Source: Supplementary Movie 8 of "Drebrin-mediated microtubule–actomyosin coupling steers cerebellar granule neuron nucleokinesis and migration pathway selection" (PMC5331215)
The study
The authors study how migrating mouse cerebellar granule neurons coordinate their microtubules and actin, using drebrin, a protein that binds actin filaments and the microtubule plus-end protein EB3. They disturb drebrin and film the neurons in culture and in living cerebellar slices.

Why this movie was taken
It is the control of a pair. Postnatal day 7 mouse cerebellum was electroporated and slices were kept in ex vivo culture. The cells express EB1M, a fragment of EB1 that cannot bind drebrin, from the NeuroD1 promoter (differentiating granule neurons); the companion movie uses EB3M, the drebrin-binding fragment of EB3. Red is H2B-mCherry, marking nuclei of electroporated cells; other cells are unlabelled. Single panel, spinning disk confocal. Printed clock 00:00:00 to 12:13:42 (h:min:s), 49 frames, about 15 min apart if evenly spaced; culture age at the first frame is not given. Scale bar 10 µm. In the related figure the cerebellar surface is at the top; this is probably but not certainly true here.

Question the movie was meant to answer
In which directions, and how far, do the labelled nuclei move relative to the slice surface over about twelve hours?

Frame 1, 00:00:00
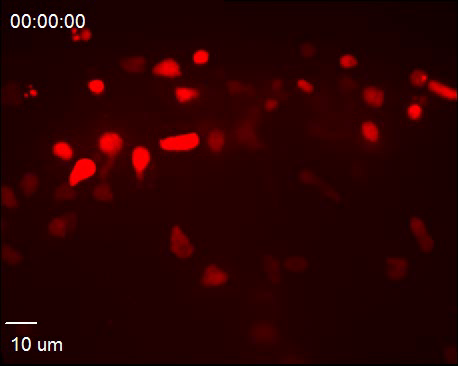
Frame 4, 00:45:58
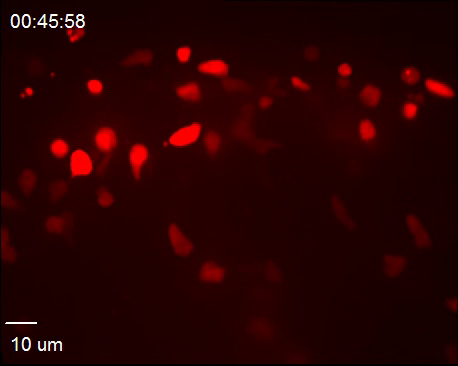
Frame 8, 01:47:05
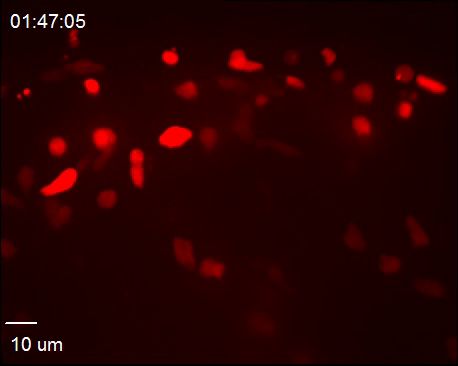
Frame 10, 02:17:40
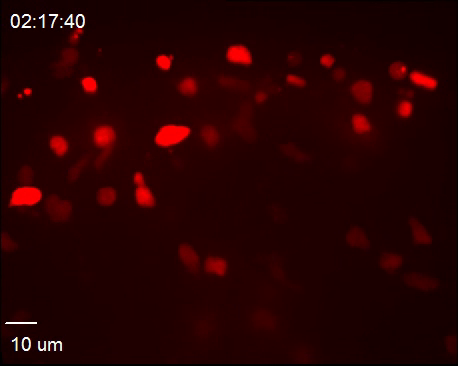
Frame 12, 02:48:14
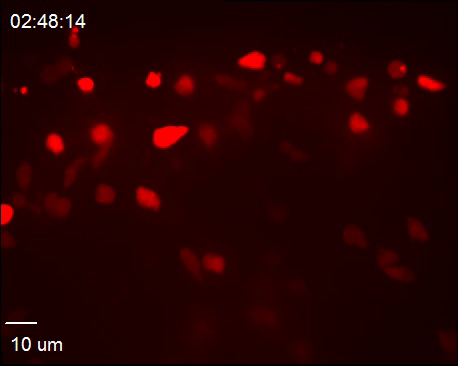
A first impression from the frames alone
A dim nucleus may thread through a narrow passage for about five hours, then release its rear. The notes miss this strand. From the first frame a thin, dim H2B strand hangs inward from the round nucleus, which has a dimmer shoulder on one side. By frames 16-22 the strand is longer (roughly 14 µm or more), with a small swelling at its inward end. By frames 24-25 it has shortened into a compact dim mass near that inward end, and the shoulder has faded. One reading is a second nucleus, first partly overlapping the round one, that passes its chromatin slowly through a narrow gap. This would be many times slower than the two-lobed nucleus, which cleared its waist in under an hour. If so, the same tissue supports fast and very slow nuclear squeezing, perhaps set by gap width, nuclear stiffness (lamins) or weak pushing from behind. Overlap with the bright nucleus makes identity uncertain.

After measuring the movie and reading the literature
Dim nucleus stalls, then slips past a neighbour
In a living slice of mouse cerebellum, one faint stretched body, probably a nucleus half hidden by a brighter one, hardly advanced for almost three hours, then moved inward over about two hours, freed its rear within about 15 minutes and became compact.

Two limits come first. The movie is a single red channel without depth or membranes, so the strand cannot be separated from the bright nucleus, and the attempted check that signal is conserved did not hold. The full sequence was seen in one object only.

The strand itself is real. From the first frame a thin H2B-labelled body, mostly 2.5-3.8 µm wide, hangs inward from a bright round nucleus. Removing a model of that nucleus leaves a crescent on its right side that runs into the strand. A control on two ordinary nuclei is usually lower but sometimes comparable, so continuity is likely rather than proven. The shoulder's asymmetry is gone by frame 23, when the strand's outer end pulls away. The inner mass shortens from 13.4 to 8.9 µm over about 75 min.

The timing differs from the first reader's account. Local tissue shifts about 3 µm toward the surface, so I measured against a neighbouring nucleus. The tip made no net advance over frames 3-14, almost three hours, and H2B signal inward of a co-moving line was flat over frames 4-14. It then rose about 4.6-fold by frame 23, nearly half of that in the last 15 min; all four line positions agree. This is a stall, a passage of about two hours and a quick release, not five hours of slow flow.

The best reading is a second, dim nucleus held stretched beside a neighbour before slipping inward. Confinement, and what sets the delay, are untested; no fixed gap was located. An unconfined slim nucleus is the main rival.

Other nuclei differ. In this movie one two-lobed nucleus is compact about 45 min after its waist is clear, and another moves within two frames; a second dim strand shortens gradually over about two hours. In the EB3M slice one nucleus is two-lobed at frames 15-16 and compact by 17, and one dim tail persists about six hours without a seen release. The companion thus supports long stretched states, not the stall-release sequence, and nothing here links them to drebrin.

The passages and figures examined, Fig. 4 and Supplementary Fig. 5 included, do not report it. Nuclear squeezing in migrating neurons is established, and striking deformation in these very neurons is cited elsewhere; that cited study was not available. What remains new is one well-timed case.

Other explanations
1. A slender nucleus lying along a fibre or tilted in depth, not confined, that later moves or turns: about 18%. For: similar width along its length, dimness, 10 µm stacks, no visible gap, rise in total signal. Against: bead growth, shoulder fading and rear retraction are coordinated.
2. Two unrelated dim objects overlapping: about 6%. For: the residual control sometimes gives comparable values on ordinary nuclei. Against: one continuous arc over about 22 frames, then changes at both ends close together.
3. A lobe or chromatin bridge of the bright nucleus that pinched off: about 5%. For: the bright nucleus's area above a fixed level fell from 368 to 165 px over frames 1-24 and it moved the opposite way. Against: no second daughter at the far end; much shrinkage precedes release.
4. Scattered light or compression: about 1%.
Cell death is not excluded; the body does not fragment but later elongates and dims.

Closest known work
Nearest opened: PMC7080992 (passages read), a review stating that migrating neurons squeeze nuclei through narrow tissue spaces and that nuclei deform extensively at constrictions, citing Wu et al. 2018. Same phenomenon; what is left is only the time course of one case, a stall then release.
PMC13661264 (passages read): zebrafish neural crest; says mouse cerebellar granule neurons suffer striking nuclear deformation and DNA damage, citing Zhang et al. 2026 (Nature). Zhang et al. could NOT be opened (not in the open collection; a check was a mistyped id) and is the likeliest place for transit times in this cell type.
PMC11310688 (passages): Nesprin-2 and nuclear migration in the same neurons; nothing on squeezing in what was returned.
PMC4289176 (passages): leading-process actomyosin in granule neurons; nothing on squeezing returned.
PMC9376816 (abstract only): nuclei deform around slender obstacles; not tissue.

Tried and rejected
Fixed-line sums were misleading because tissue and halo move; replaced by the co-moving line. Conservation of signal failed. The residual control was only partly clean. A second dim strand to the left, first tracked wrongly, was re-measured: 12.2 x 3.9 µm at frame 9 to 8.0 x 4.7 µm at frame 18 (about 2 h 17 min), shortening gradually as it moves; it speaks against stall-then-release being general. Two reference nuclei could not be tracked. Steady threading over five hours was rejected. No fixed constriction was found. The final literature search could not run.

